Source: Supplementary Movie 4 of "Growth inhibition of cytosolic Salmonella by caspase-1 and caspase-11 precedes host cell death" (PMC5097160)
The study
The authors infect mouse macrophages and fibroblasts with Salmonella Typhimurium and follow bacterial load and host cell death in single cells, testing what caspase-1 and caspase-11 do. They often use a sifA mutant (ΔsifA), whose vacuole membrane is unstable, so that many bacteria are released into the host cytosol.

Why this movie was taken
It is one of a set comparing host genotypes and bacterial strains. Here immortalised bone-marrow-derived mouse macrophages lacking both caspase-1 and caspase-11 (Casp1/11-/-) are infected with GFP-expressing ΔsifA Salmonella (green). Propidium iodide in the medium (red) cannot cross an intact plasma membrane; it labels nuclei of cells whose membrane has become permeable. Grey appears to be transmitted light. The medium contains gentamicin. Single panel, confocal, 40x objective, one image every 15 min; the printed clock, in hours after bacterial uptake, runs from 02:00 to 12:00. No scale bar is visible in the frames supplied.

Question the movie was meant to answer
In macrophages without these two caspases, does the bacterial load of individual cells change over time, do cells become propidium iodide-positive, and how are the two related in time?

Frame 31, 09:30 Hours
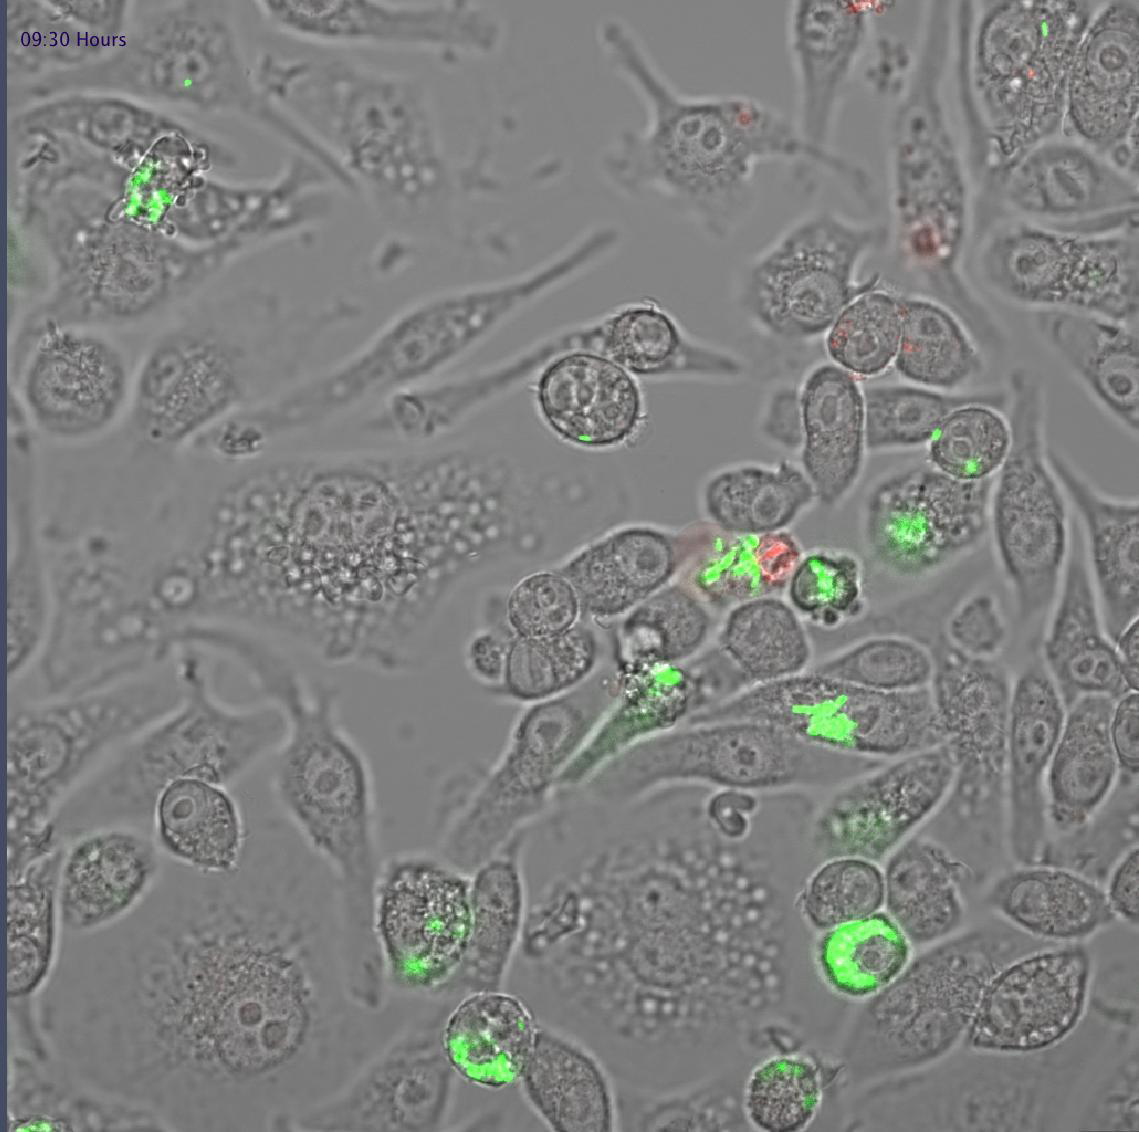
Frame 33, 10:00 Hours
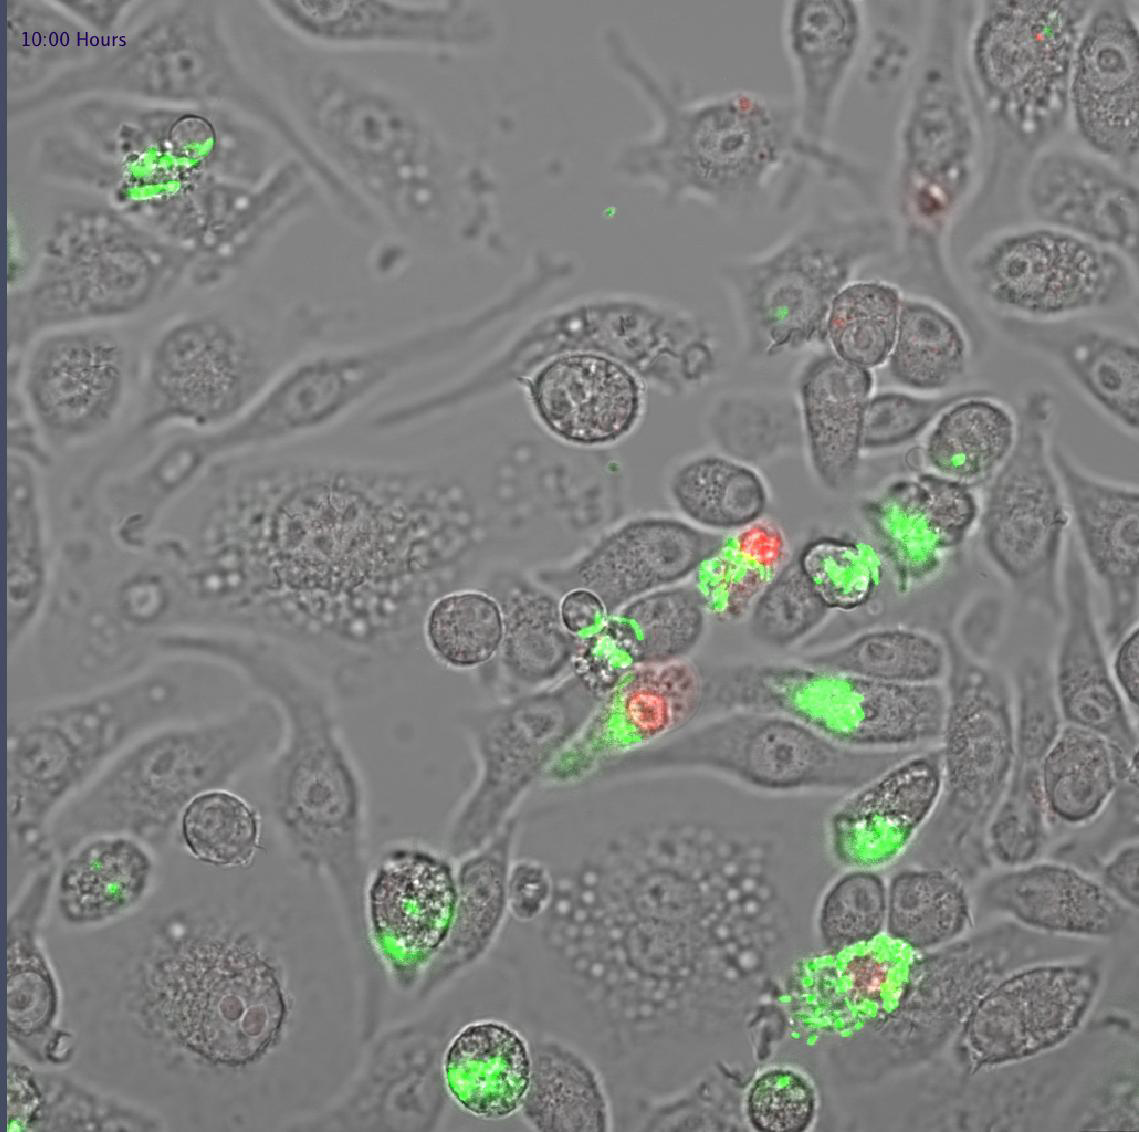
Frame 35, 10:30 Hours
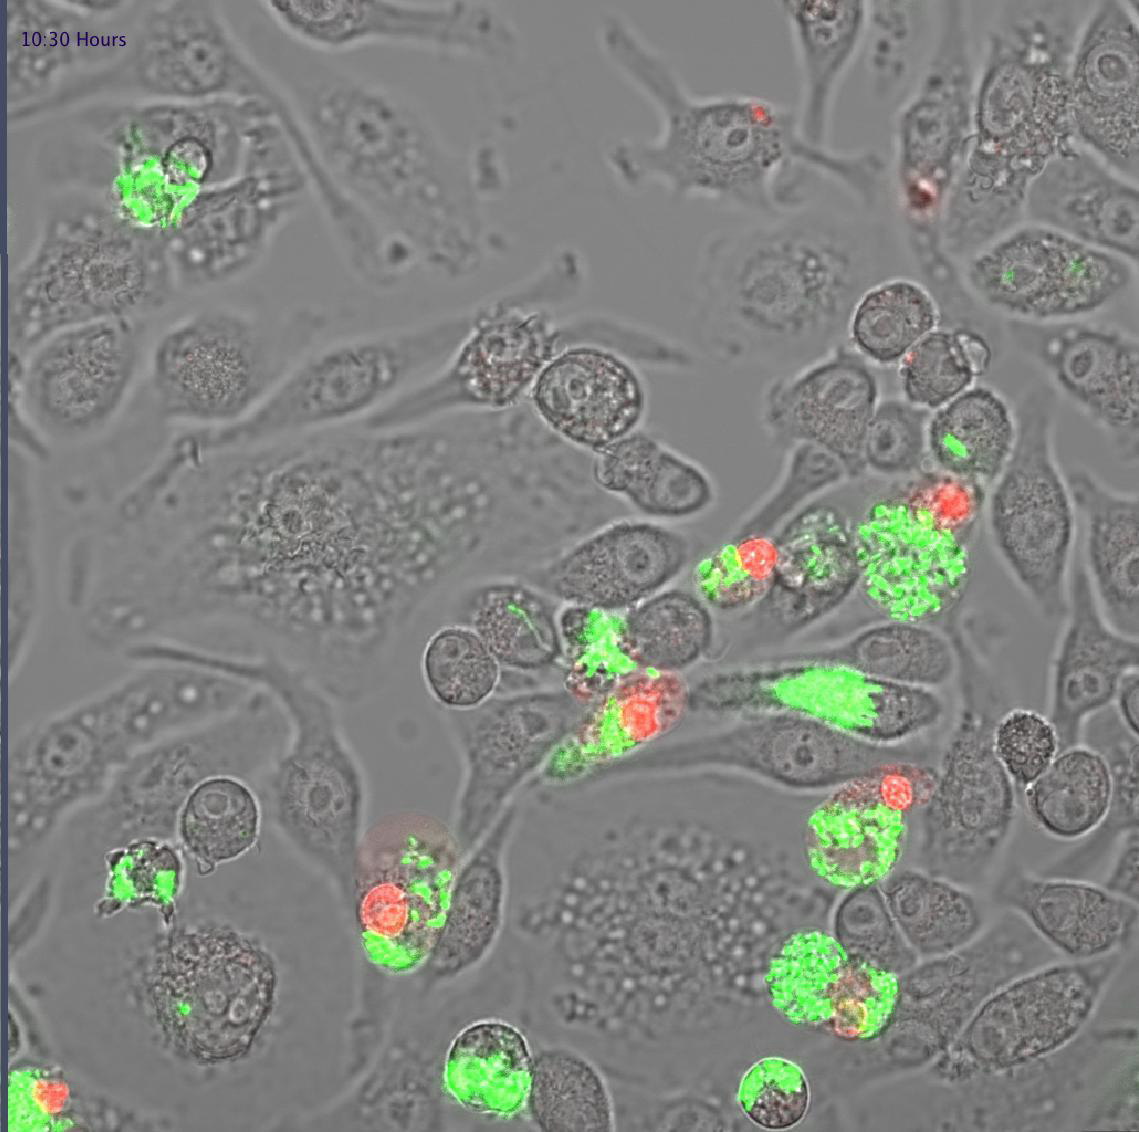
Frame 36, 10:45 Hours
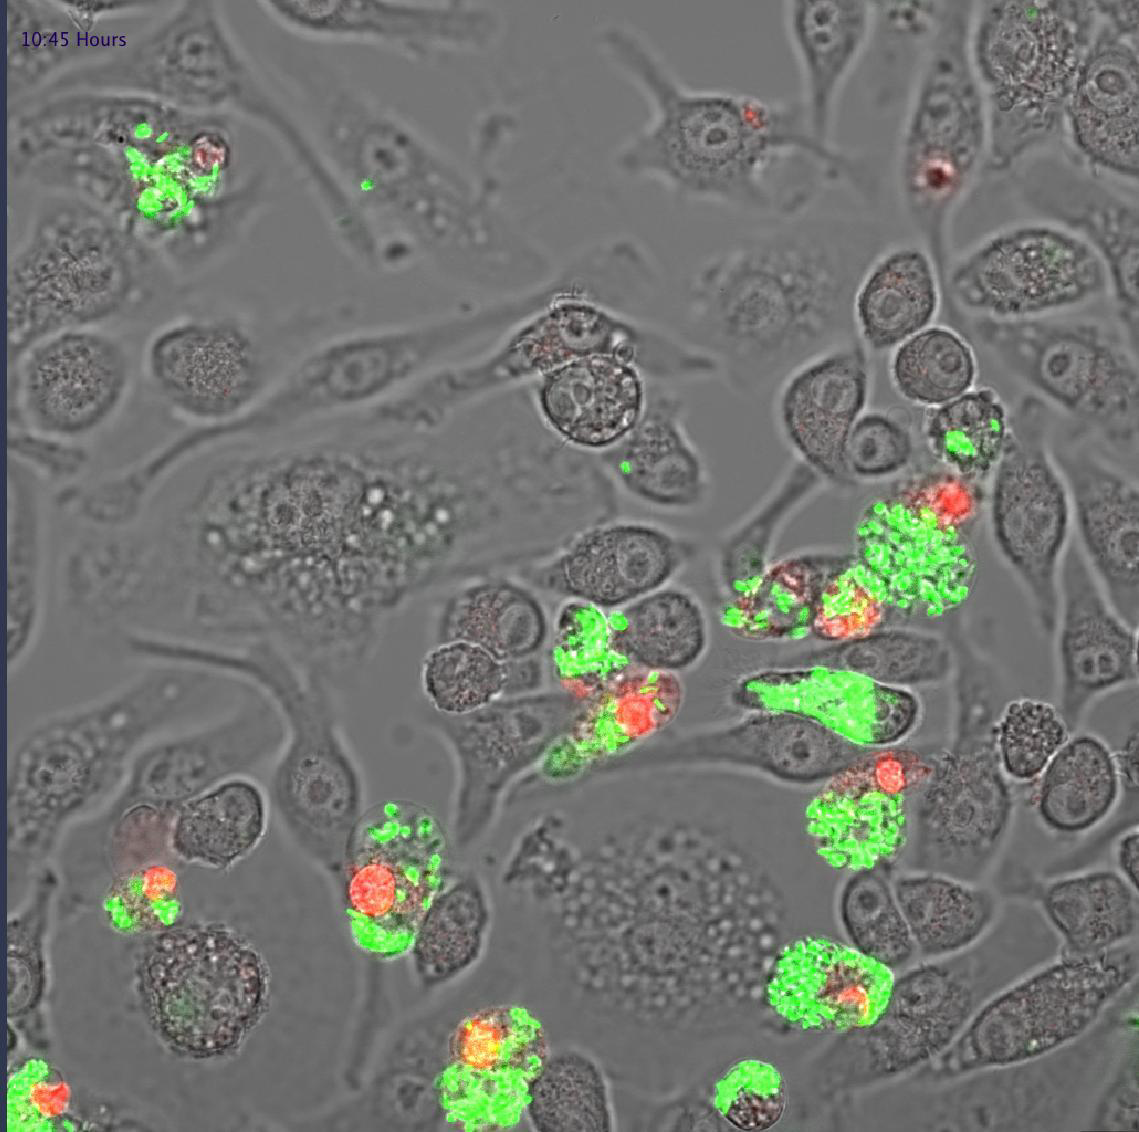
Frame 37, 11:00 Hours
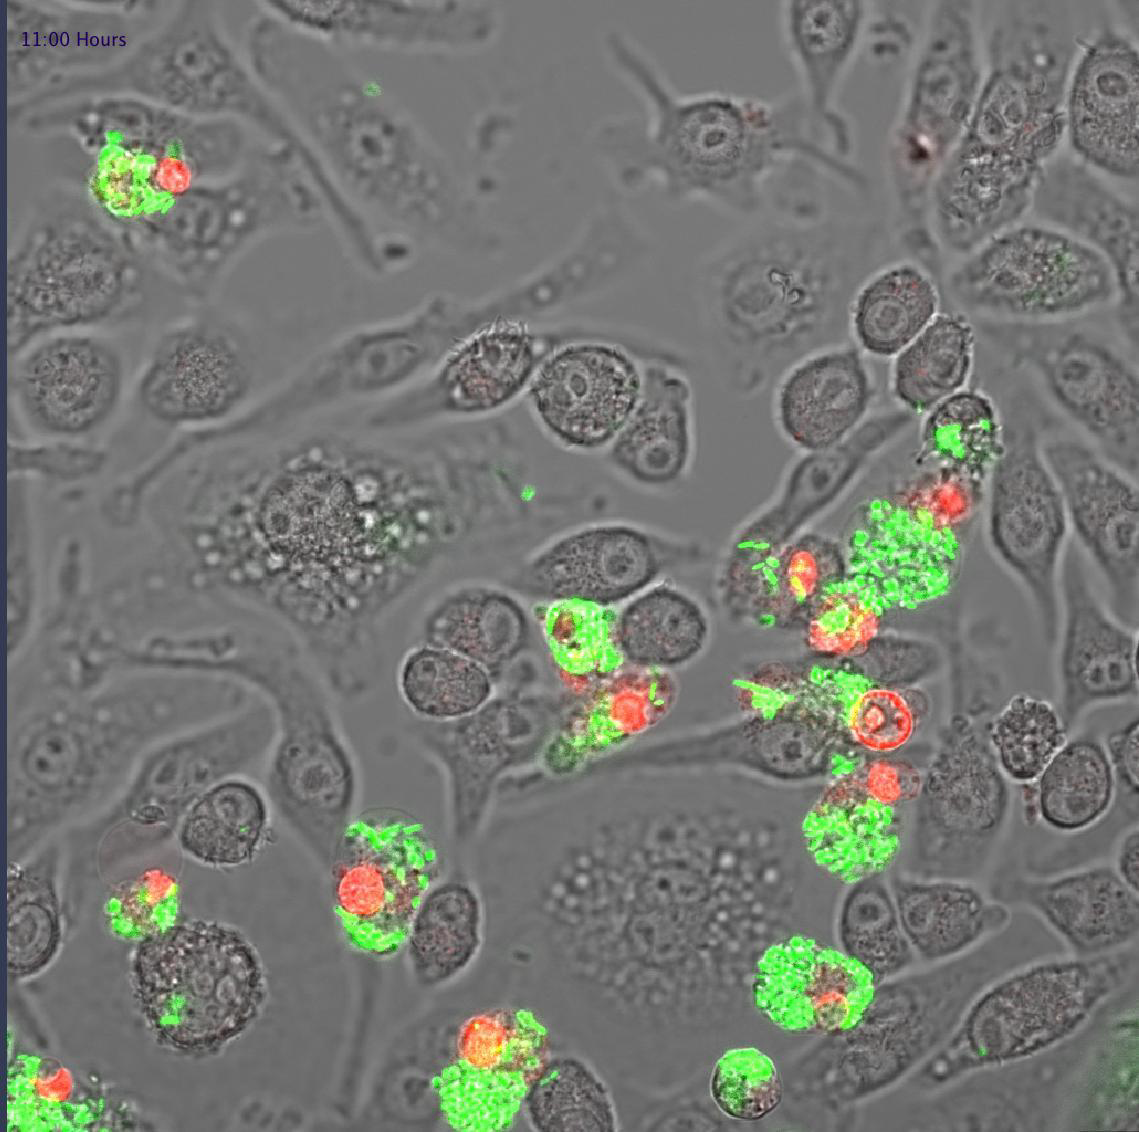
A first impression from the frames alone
Host permeabilisation loosens a dense bacterial mass, which may inflate GFP area without growth. The polarised host has a compact, sharply bounded mass at one end at 10:15. At 10:30 the same bacteria fill a larger rounded bag as separate rods, while its nucleus labels. The larger lower host does the same between 10:30 and 10:45. The loosening tracks permeabilisation, so the intact cytoplasm, its cytoskeleton or crowding may hold the bacteria together. It also weakens the notes' use of field GFP area as load after 09:30: part of the second fivefold rise to 10:45 may be expansion. Growth in still-sealed hosts before lysis is not affected.

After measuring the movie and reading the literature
Some bacterial clumps loosen when host cells rupture
In 4 of 11 measurable macrophages packed with Salmonella, the clump of bacteria roughly doubled its visible area and broke up into separate rods in the 15 minutes when the host cell became leaky, so a jump in green area at that moment should not simply be read as growth.

Three tests that the reader's idea needs cannot be run on this movie: volumetric bacterial signal, rod counts, and disturbance of the host cytoskeleton. The pooled test that could be run does not reach significance. Patch area at dye entry rises by a median x1.52 in 11 hosts, against x1.23 over 19 sealed intervals (p=0.10).

What is seen is narrower. Macrophages without caspase-1 and caspase-11 fill with ΔsifA Salmonella before they become leaky. In 4 of 11 measurable hosts a dense mass enlarges x1.8-2.4 in the interval of propidium iodide entry and resolves into separate rods. One of the four was out of focus before. Five others enlarge x1.3-1.6, which growth could explain, and two shrink. Texture coarsens in 10 of 12 hosts. In three hosts the gaps close again within one or two frames.

Elsewhere the coarsening appears in three hosts picked by eye: two without caspase-11 and one carrying wild-type Salmonella, where clipping is slight. None doubles in one interval. In all three, loosening is visible before nuclear dye passes threshold, and in one the dye never does. So rupture may be the event, but dye permeability is not shown to trigger loosening, and 15 min sampling cannot order them.

The best explanation, at about 55%, is that the corpse swells or spreads and gives bacteria room. In both hosts measured, bacteria afterwards cover more than the whole former cell in that plane. Flattening and refocusing would look alike. Active confinement by cytoplasm or cytoskeleton is untested, since no host structure is labelled.

The measurement warning is reasonable but rough. From 09:30 to 10:45 field green area rises fourfold, and 14-25% of the rise is excess at lysis steps. The upper figure includes two hosts with focus problems. The later field plateau fits antibiotic entering leaky cells, but that cause is inferred, and four hosts still enlarge just after lysis.

The source paper is not affected. It scores bacteria per cell at the dye switch, uses flow cytometry of dye-negative cells and counts colonies. Its Fig. 4g appears to show these same hosts, and Fig. 3g a similar one, without comment. The nearest paper opened follows Pseudomonas and restricts area to live cells; another records macrophage swelling before rupture. What is left as new is a small measurement in four hosts. The practical lesson is to restrict area-based load to sealed cells.

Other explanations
1. Flattening, settling or refocusing of a collapsed round host (20% alone; likely contributor). For: D and J blurred before; in-plane signal rises x1.4-2.3 in A-D, which pure dilution within a slice would not give, though clipping makes that signal unreliable; voids close again. Against: A-C were in focus before and dark gaps open.
2. Intact cytoplasm or cytoskeleton actively holds the mass until lysis (15%). For: timing. Against: no label or perturbation; growth in a confined cell packs bacteria anyway; loosening may lead PI.
3. Display saturation hides gaps beforehand (5% alone; contributor). For: 25% clipped before, 16-17% after. Against: the WT-Salmonella host changes texture at 2-3% clipping; clipping cannot double a footprint.
4. Growth in that interval (5% for A-D; for the five hosts at x1.33-1.57 it cannot be excluded). Against in A-D: x1.82-2.38 against a sealed median of x1.23. For: two sealed intervals at low load exceed x1.8.
5. Change in bacterial shape or viability: not testable here.

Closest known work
Nearest: PMC8853526 (passages opened). Pseudomonas in epithelial cells with PI: loss of motility and replication coincides with PI and antibiotic entry; GFP area summed in live cells only. Same: bacterial behaviour changes at permeabilisation, and area is limited to live cells. Differs: bacteria spread before death and no dense mass loosens.
PMC6294780 (passages opened): macrophages swell up to 30-50% before pyroptotic rupture and contract after. Same: host swelling around rupture. Differs: no bacteria, gasdermin pathway.
PMC5350509 (passages opened): M. tuberculosis keeps growing after PI entry. Differs: opposite growth outcome, no loosening in passages read.
PMC5097160 (source): pictures it, does not discuss it.
PMC3882239, PMC8432900, PMC3374820: search openings only; cytosolic Salmonella in epithelial cells.
Left as new: a per-host measurement of a dense Salmonella mass loosening around rupture, in four hosts of one movie. Nothing measuring this was found in nine searches, which is weak evidence of absence.

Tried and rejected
Not possible here: 3D integrated GFP before and after PI (one plane, clipping), rod counts (rods merge in sealed masses), cytoskeletal or digitonin perturbation, faster sampling to order loosening and PI. Rejected: integrated GFP from the merged display; expansion as a rule for all hosts (2 of 11 shrink, p=0.10); J and, largely, D as evidence of expansion because of focus; saturation alone; permeability as demonstrated trigger; complete growth arrest after lysis in every host (four still enlarge in the first interval). Consecutive frames 28-41 all differ, so no repeated frame explains the steps.

